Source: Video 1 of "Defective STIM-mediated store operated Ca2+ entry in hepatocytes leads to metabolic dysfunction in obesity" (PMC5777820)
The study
The authors compare hepatocytes from lean and obese mice, and remove or add STIM1, an endoplasmic reticulum (ER) membrane protein that senses calcium inside the ER, to ask how calcium entry from outside the cell relates to stress and to glucose and lipid metabolism.

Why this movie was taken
It is a check of the STIM1-YFP fusion protein, which is delivered by adenovirus in later experiments. Living primary mouse hepatocytes expressing STIM1-YFP are treated with 1 µM thapsigargin, which blocks the SERCA pump and so empties the ER of calcium. Single greyscale panel; brightness is YFP fluorescence, that is, where the STIM1 fusion protein is. The printed clock (min:s) runs from 00:00 to 11:45. Not stated for this movie: whether the cells are from lean or obese mice, when on the clock the drug was added, the calcium in the medium, the microscope, the frame interval and the scale.

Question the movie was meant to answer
Does the distribution of STIM1-YFP in hepatocytes change after thapsigargin, and if so, where and when?

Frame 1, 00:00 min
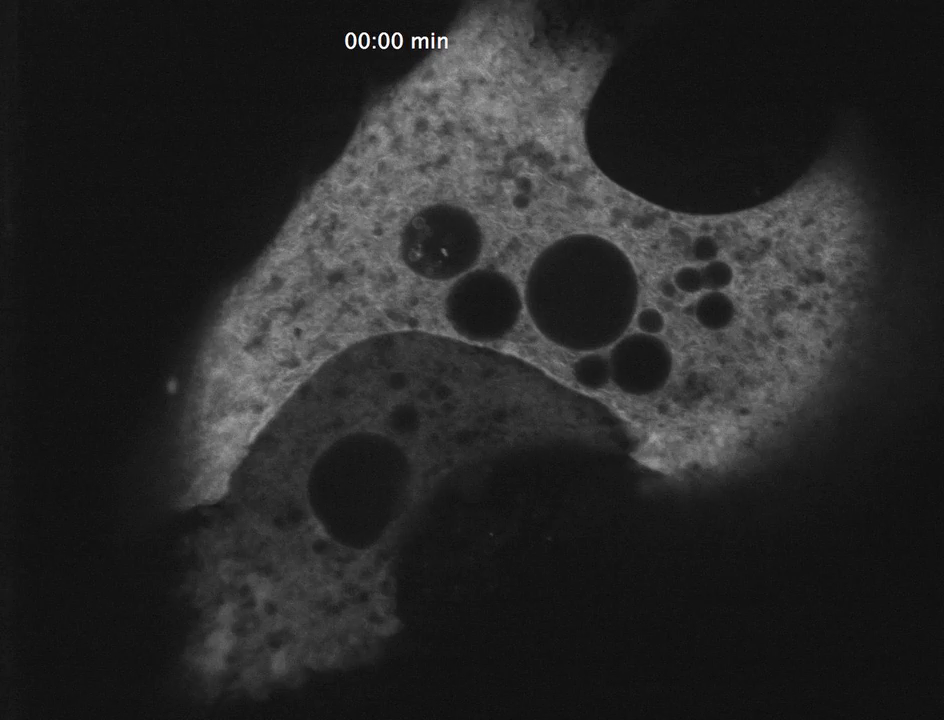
Two touching hepatocytes carry STIM1-YFP in their ER, the membrane network that stores calcium and occupies much of a liver cell's cytoplasm. Normally SERCA pumps calcium into the ER to offset a steady leak, and STIM1's luminal domain binds calcium and stays inactive. From work in other cells, when the store empties STIM1 loses that calcium, oligomerises and gathers where ER lies close to the plasma membrane, opening Orai channels so that calcium enters. Thapsigargin blocks the pump so the leak drains the store, testing whether the fusion protein still senses this and relocates.

At this moment STIM1 looks as expected for a filled store: it is spread through a fine, lacy ER across the cytoplasm, with no obvious clusters. A thin brighter line follows part of the border between the cells, so some ER probably already lies along that membrane; later enrichment must be judged against it. The upper cell is much brighter, most likely because it expresses more of the fusion protein. STIM1 is absent from the round dark bodies, probably nuclei among the largest and lipid droplets or vacuoles among the rest, while the small dark gaps are probably mitochondria and other organelles. Since the time of drug addition is unknown, this is only an apparent baseline.

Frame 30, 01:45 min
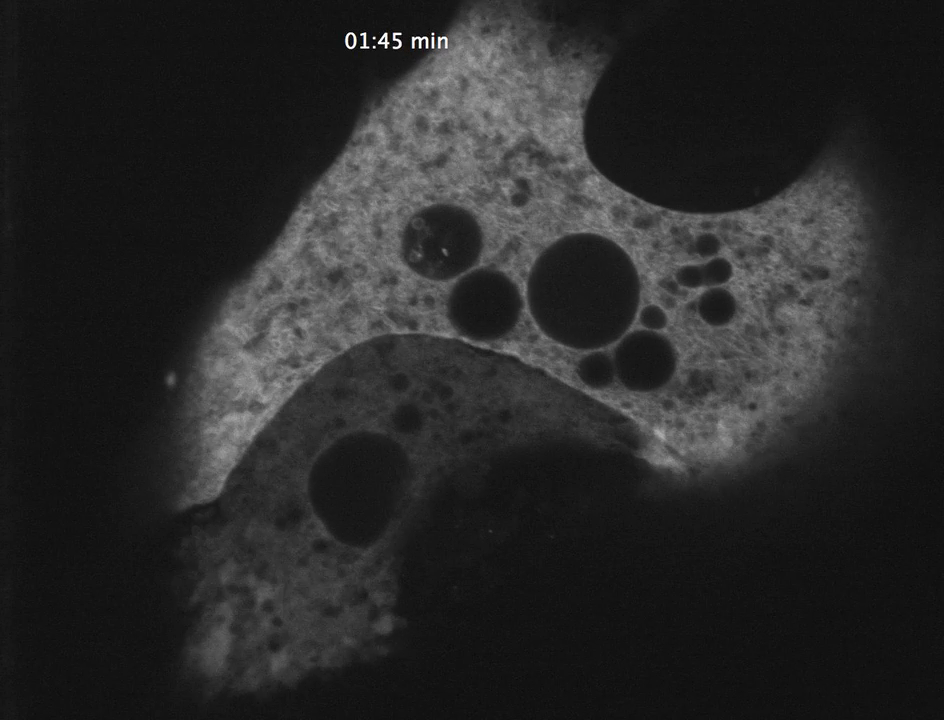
STIM1 is still distributed through the ER network in both hepatocytes, with no clear move to the cell edge. No spread of clusters has appeared, and the line along the shared border is no stronger overall than at the start. So either the drug has not been added, or the store has not yet drained far enough for STIM1 to gather. With the pump blocked, calcium leaves only by leak, which in other cells usually takes minutes.

In the brighter cell, particularly the lobe beyond the vacuole-like bodies, some STIM1 lies in fine, partly aligned strands. These come and go, and by 01:45 the network is about as aligned as it was at 00:00, so they are fluctuations of a resting ER rather than a new arrangement. ER tubules running along microtubules could produce them; in other cells resting STIM1 also binds EB1 at growing microtubule tips. Small focus changes can hide or reveal such strands, and I would not read them as activation. Short bright streaks at one end of the border lie where STIM1 was already bright, and are too local to count as recruitment.

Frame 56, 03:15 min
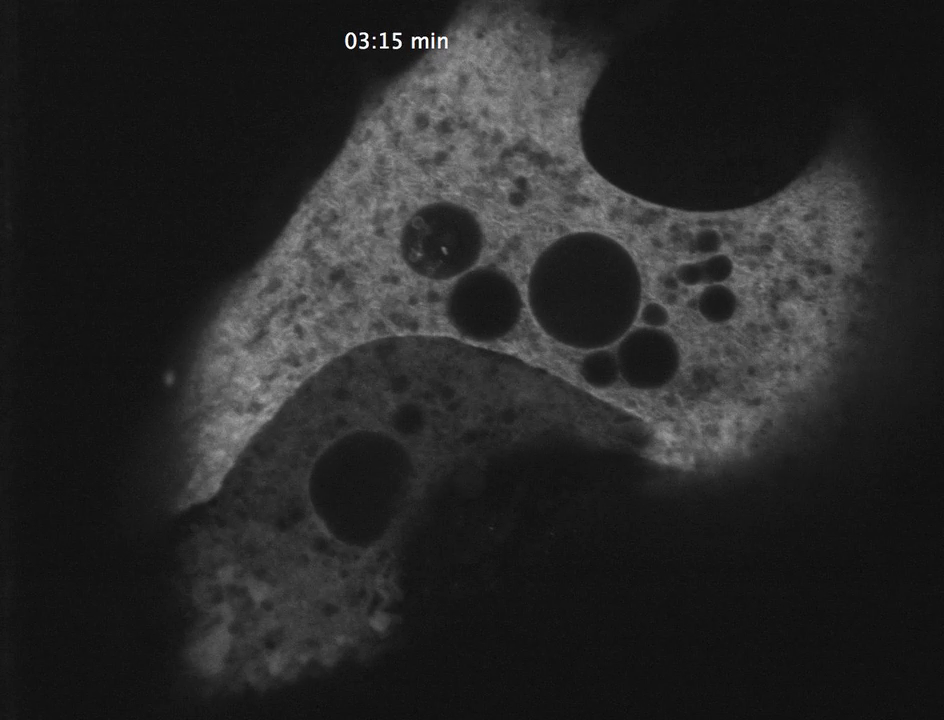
STIM1 has still not moved to the plasma membrane in either hepatocyte: it stays spread through the ER, with no field of clusters and no sustained strengthening along the shared border. If thapsigargin is already present, the store probably has not drained enough for most STIM1 to lose its calcium and oligomerise.

The short bright streaks at one end of the border fade by 02:15, which supports reading them as a passing ER arrangement or focus effect rather than recruitment. Both cells dim briefly at that moment, as a nudge to the focus would cause; it could even be a disturbance of the dish when drug was added, but nothing in the movie shows that. The aligned strands in the brighter cell's far lobe keep fluctuating without a lasting loss. They therefore give no sign that STIM1 is leaving microtubules, and in SiHa cells STIM1 can still interact with EB1 after thapsigargin (PMC8602801).

In the dimmer cell, one STIM1-bright patch at a corner of the free end becomes brighter and more sharply outlined. That end was already patchy, so this is probably an ER sheet or fold, and too broad to call a STIM1 cluster.

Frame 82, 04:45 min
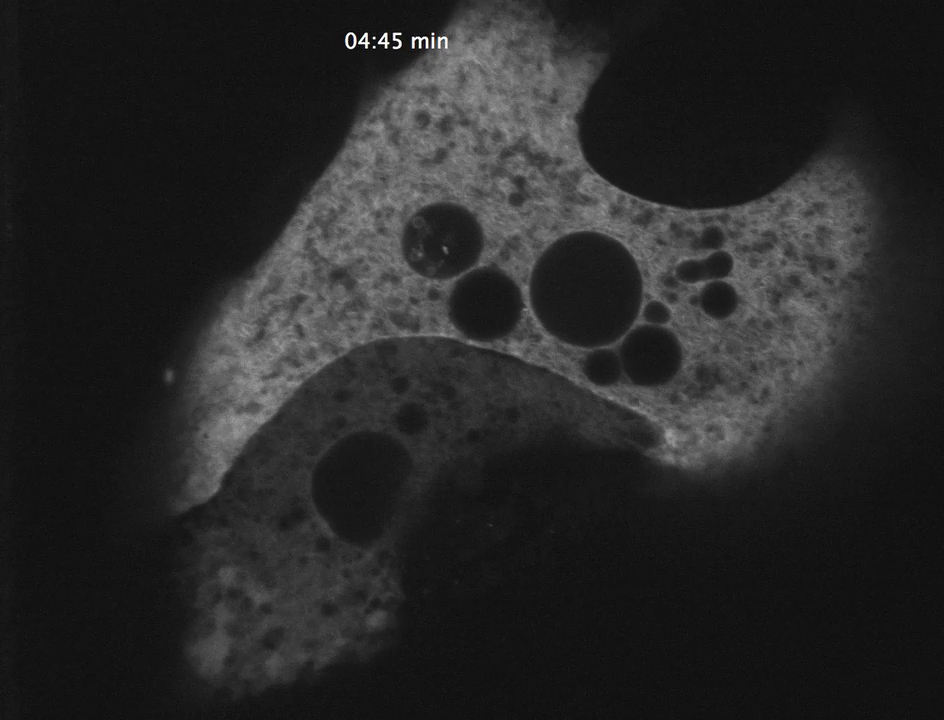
STIM1 remains in its resting pattern, spread through the ER of both hepatocytes. No field of clusters appears, and the line along the shared border gains no lasting strength, so STIM1 is not yet visibly gathering at the plasma membrane. If thapsigargin is already acting, the ER probably still holds enough calcium to keep most STIM1 inactive. A small early loss of calcium could go unseen, because the first oligomers would be too small to resolve within such a bright network.

In the dimmer cell, the STIM1-bright patches near the free end lose the sharp outlines they had at 03:15 and become softer and rounder. Activated STIM1 would be expected to tighten into clusters, so this supports reading them as ER folds or sheets drifting through the focal plane. The vacuole-like bodies shift only slightly and keep their shapes, so neither cell shows gross swelling or ER fragmentation.

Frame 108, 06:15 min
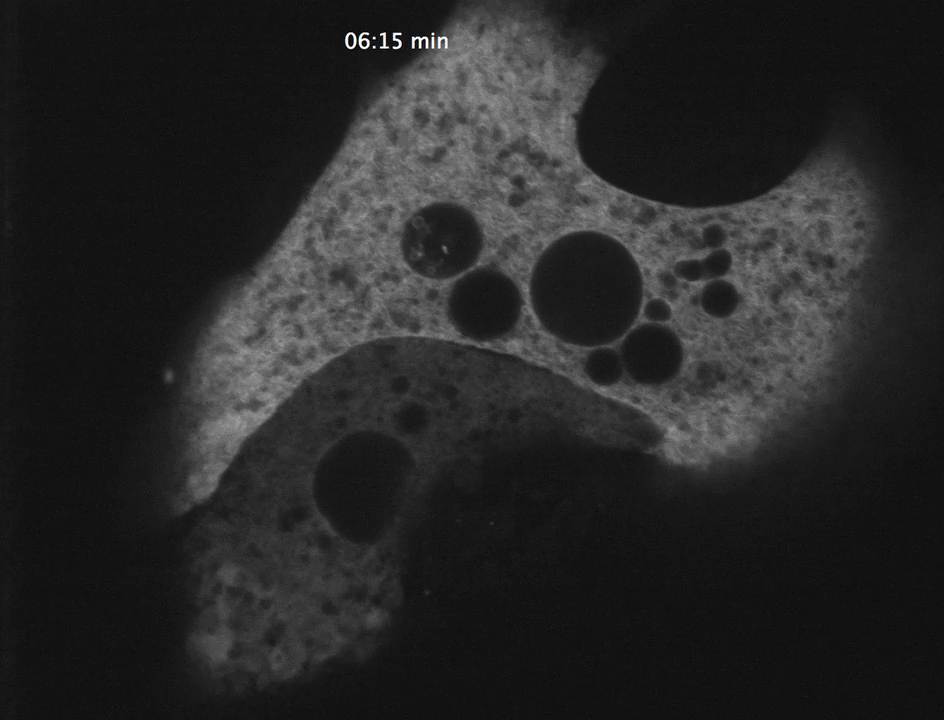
STIM1 still shows its resting pattern in both hepatocytes. It fills the ER between the organelles, with no field of clusters, no clear thinning of the interior network, and no strengthening along the shared border or the cells' free edges. The bright ER at the end of the border even weakens slightly by 06:15, the opposite of what recruitment to that membrane would give.

In SiHa cells, activated STIM1 clusters were largest about 10 minutes after 2 µM thapsigargin (PMC8602801), so a slow build-up is normal. More than six minutes without any visible clustering therefore fits either a drug added after the clock started or a slow calcium leak in these cells, and the movie cannot separate them.

The dimmer cell's shape or height is changing: STIM1 signal in the middle of the arm it extends along the border has fallen by about a quarter to a third since 03:00, while the arm's tip is unchanged. The arm is probably thinning or lifting out of the focal plane, not redistributing STIM1. Near this cell's free end the patches grow fainter, and some STIM1 now outlines small dark bodies as partial rings. This is probably ER wrapped around droplets or vesicles as they shift through the focal plane, not STIM1 oligomerising.

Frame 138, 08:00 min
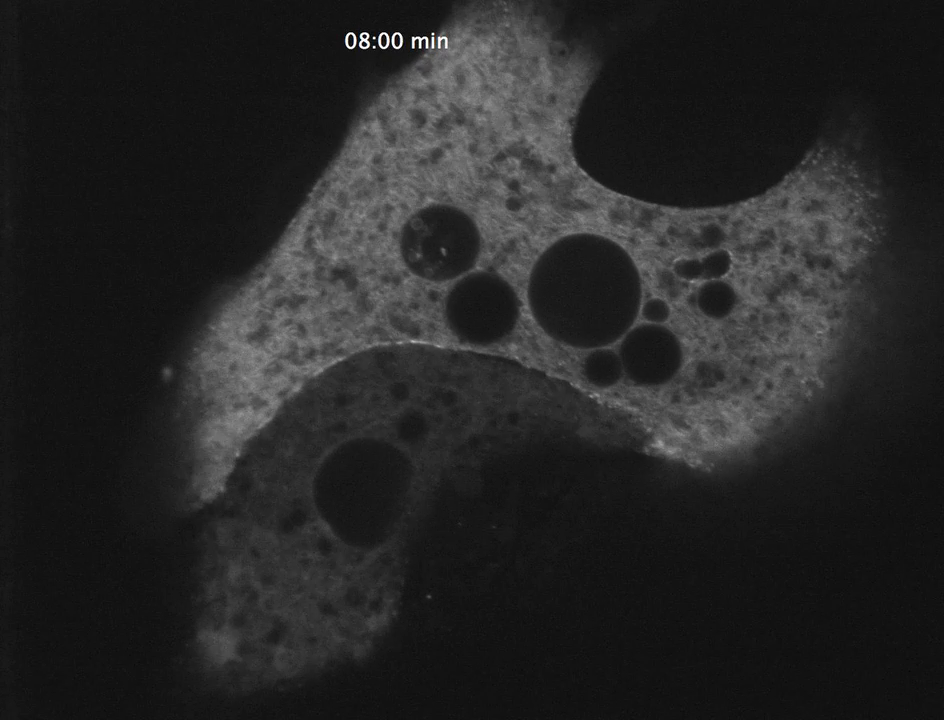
STIM1 is now gathering at the plasma membrane, the first clear sign that the ER store has emptied enough to activate it. In the brighter cell, small clusters begin to show at one end of the shared border between about 07:15 and 07:45. By 08:00 they dot much of that border, parts of the free edges, the cell's narrow neck and the tip of the far lobe, where a sloping membrane probably shows them face-on. Losing calcium presumably lets STIM1 oligomerise and become trapped at ER-plasma membrane junctions, where it could open Orai channels; calcium entry itself is not measured here. Almost simultaneously, from about 07:30, STIM1 brightens in spots around a small pair of dark bodies, possibly ER contacts with their membranes.

Most STIM1 remains in the interior ER, which dims modestly, perhaps through relocation, though bleaching or focus could contribute. In the dimmer cell, a few faint specks begin to show along its free side, still barely above the earlier background; clusters on the shared border cannot be assigned with certainty. The crest of the border also starts to move into the dimmer cell, whose nuclear edge moves with it, so the cells are changing shape or tilting through the focal plane, which affects how sharply a membrane shows. The rapid onset after a long quiet period fits either late drug addition or a threshold reached by slow leak.

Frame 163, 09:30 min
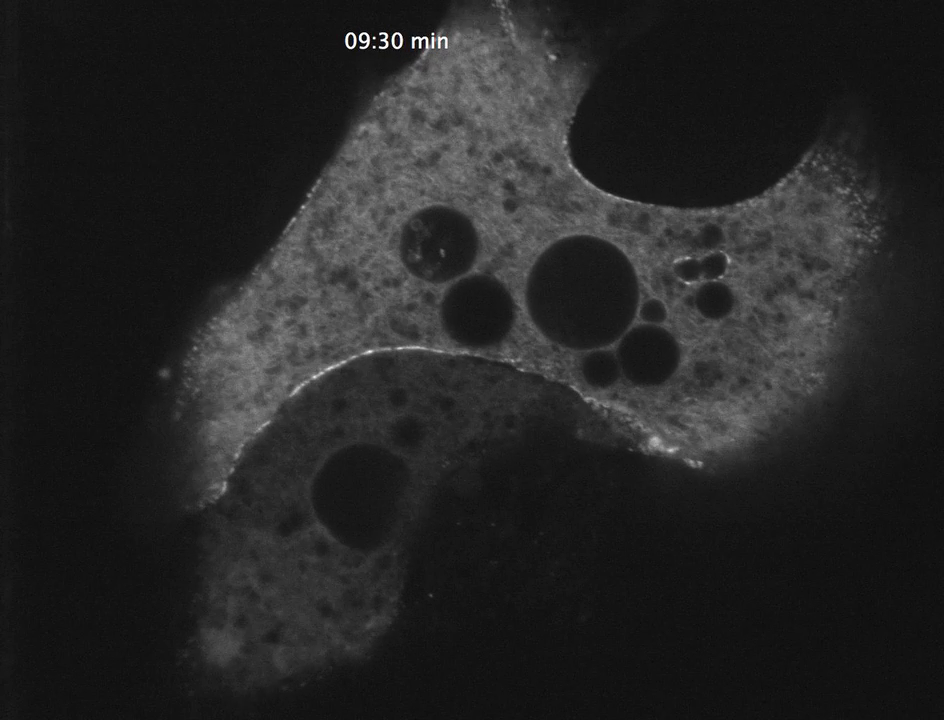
STIM1 keeps accumulating at the plasma membrane of both hepatocytes, so the stores evidently remain depleted enough to hold it active. In the brighter cell, the scattered clusters strengthen and merge into a nearly continuous line along much of the border; at its crest the line rises from about 1.5 to 2.1 times the adjacent ER. Beads of STIM1 become clear along the outer free edge from about 08:15 to 08:30, increase along the concave edge, brighten at the far-lobe tip, and line up as a row in the cell's narrow neck. From 08:15 a few clusters also dot the area between the large vacuole-like bodies and the border. This spread suggests that junctions all around the cell trap activated STIM1.

The interior ER dims further but keeps much of the protein, perhaps because overexpressed STIM1 outnumbers the available junction sites. The dimmer cell's interior holds nearly steady meanwhile, so bleaching alone is unlikely to explain the loss; relocation or focus may.

STIM1 also forms a broken, beaded rim around the small pair of dark bodies, but not around the large ones. In other cells, STIM1's tail binds PIP2 in the plasma membrane, so this pair may be an infolding or lumen with a similar membrane. In pancreatic acinar cells STIM1-YFP avoids the apical membrane (PMC2887489), which makes a canaliculus-like lumen less obvious.

The dimmer cell now responds too: faint clusters spread along its outer free edges, roughly doubling since 08:00. Its arm along the border fades further in the middle, probably thinning or leaving the focal plane.

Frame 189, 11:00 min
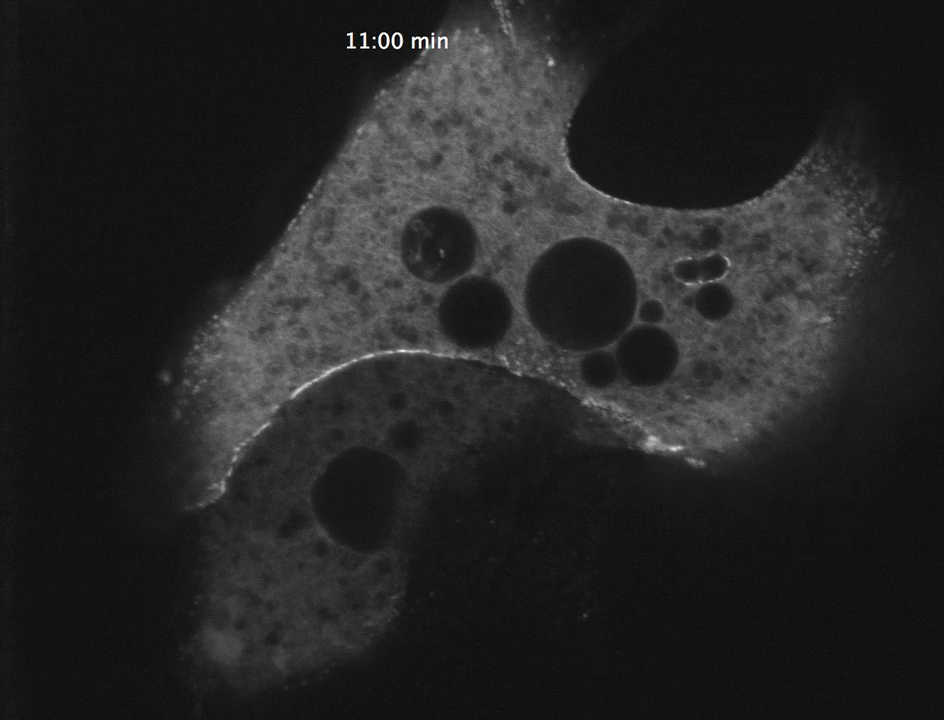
STIM1 recruitment is approaching a plateau in the brighter cell: the main line on the shared border gains only about 10% more by 11:00, much less than in the preceding minutes, and the beads along the free edges hold their positions. This is expected if SERCA stays blocked, because thapsigargin binds it almost irreversibly and calcium entering from outside could not refill the ER, leaving STIM1 active. Much STIM1 still fills the interior ER.

The local patch of clusters between the large vacuole-like bodies and the border, sparse until now, becomes denser and wider from about 09:45 to 10:45. These are probably ER-plasma membrane junctions on a sloping part of the border, seen face-on. The border has shifted toward the dimmer cell by about a sixth of that cell's nuclear width since 07:00, so tilting of the membrane into focus probably contributes alongside any new clustering. The row of clusters in the narrow neck also brightens until about 10:15.

Around the small paired bodies, STIM1 now forms a more continuous two-lobed outline, consistent with one connected, plasma-membrane-like lumen, though unproven.

The dimmer cell goes on gathering STIM1: its faint clusters become somewhat more numerous, mainly along the free side facing away from its arm, and some sharpen into short bright bars at the opposite edge. It is a weaker version of the same response, as fewer labelled molecules per junction would give.

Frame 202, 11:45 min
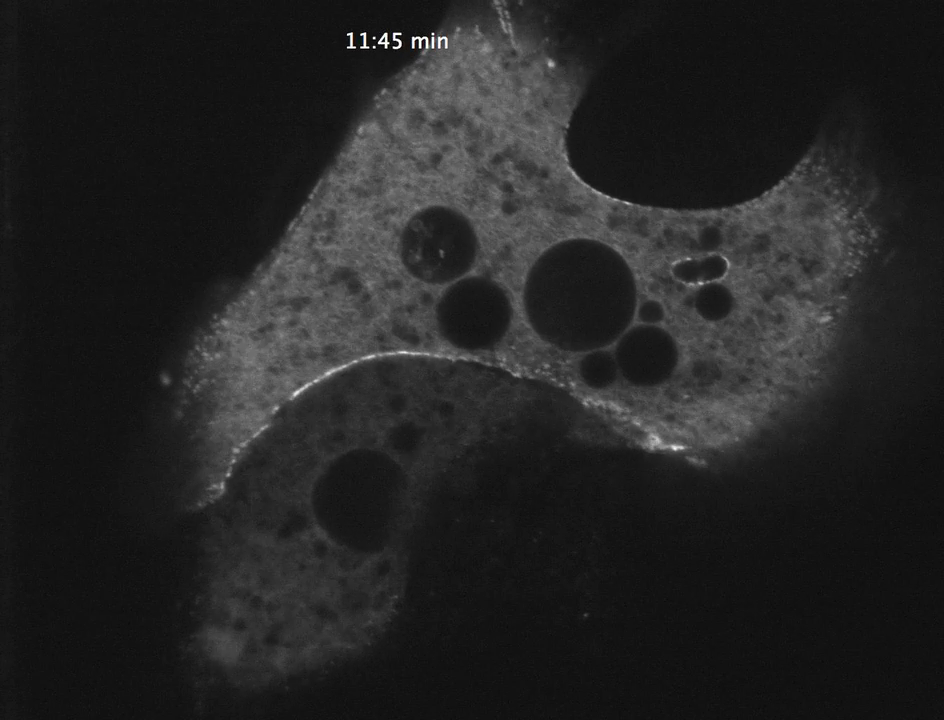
STIM1 stays clustered at the plasma membrane of both hepatocytes to the end of the movie, with no sign of returning to the ER at large. In the brighter cell, the line on the shared border, the beads along the free edges, the clusters at the far-lobe tip and in the neck, and the two-lobed outline all keep their places with little net gain. This is the expected steady state if the blocked pump keeps the store empty. The cluster patch between the vacuole-like bodies and the border also persists, so it was not a passing flicker, although a tilted membrane could still contribute. In the dimmer cell the faint clusters along the free edges hold in number while its interior ER stays about as bright as at 11:00, so its weaker response persists too.

For the question asked, STIM1-YFP does relocate, from about 07:15 to 07:45, to discrete sites around the brighter cell's edge, and more faintly and slightly later in the dimmer cell, while much of it remains in the interior ER. The fusion protein therefore behaves as a working store sensor should, but Orai opening and calcium entry are not shown. Without the time of drug addition or an untreated control, the true delay cannot be measured.

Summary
STIM1 spans the ER membrane and senses the calcium stored inside. From other work, thapsigargin blocks SERCA, the leak empties the store, and calcium-free STIM1 oligomerises and is trapped where ER meets plasma membrane, where it can open Orai channels. From 00:00 to about 07:00, STIM1-YFP stayed spread through the ER of both hepatocytes, apart from a faint line already present along part of their shared border. Clusters first appeared in the brighter cell at about 07:15–07:45 and dotted its edges by 08:00. By 09:30 they had merged into a nearly continuous line along much of the border and formed beads along the free edges and in the cell's neck. Recruitment neared a plateau by 11:00 and persisted to 11:45, as expected if the store stays empty. The dimmer cell followed from about 08:00–08:30 with fainter clusters along its free edges, which rose in number until about 11:00 and stayed. The brighter cell's interior ER dimmed but kept much STIM1, perhaps because junction sites were limited. After 08:00 the dimmer cell's interior changed little, so bleaching alone is unlikely to explain that dimming; focus may contribute.

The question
Yes, the distribution changes: STIM1-YFP moves from a diffuse ER pattern to discrete sites at the plasma membrane, most strongly along the shared border, then the free edges, neck and far-lobe tip. The movie shows where clearly for the brighter cell and faintly for the dimmer one; compare 00:00, 03:15 and 06:15 with 09:30 and 11:45. It answers when only partly: onset is about 07:15–07:45 on the clock, but the delay after thapsigargin is unknown. Two cells of unequal strength and no untreated control also limit the claim that the drug caused the move. The border and the dimmer cell's nuclear edge shift over the same minutes, so shape or focus changes accompany the response, but they cannot easily explain new beads around several edges of two cells. Calcium entry was not measured.

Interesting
1. STIM1 outlines the small paired bodies as one two-lobed rim (first spots at 07:30, more continuous by 11:00–11:45), but not the large round bodies. It starts with the border clusters, so the pair may be a plasma-membrane-like lumen or infolding. A canalicular lumen is less obvious, because in pancreatic acinar cells STIM1 puncta avoid the apical membrane (PMC2887489). The selectivity is clear, the identity is a guess. Test with a membrane-impermeant dye, a PIP2 probe, canalicular markers and electron microscopy.

2. The shared border gains a nearly continuous line, while free edges carry separate beads. Cell–cell contacts may hold more ER junctions, or both cells may contribute. Confidence is moderate, because the border moves and probably tilts as the line forms. Test with three-dimensional imaging, Orai1 labelling and differently tagged STIM1 in neighbouring cells.

3. The dimmer cell responds with fewer visible, fainter clusters that are first seen perhaps half a minute to a minute later. Lower STIM1 expression may keep early clusters below detection, or its store may drain later. I cannot separate these. Test by imaging an ER calcium sensor alongside STIM1-YFP across many cells with varied expression, recording the time of drug addition.

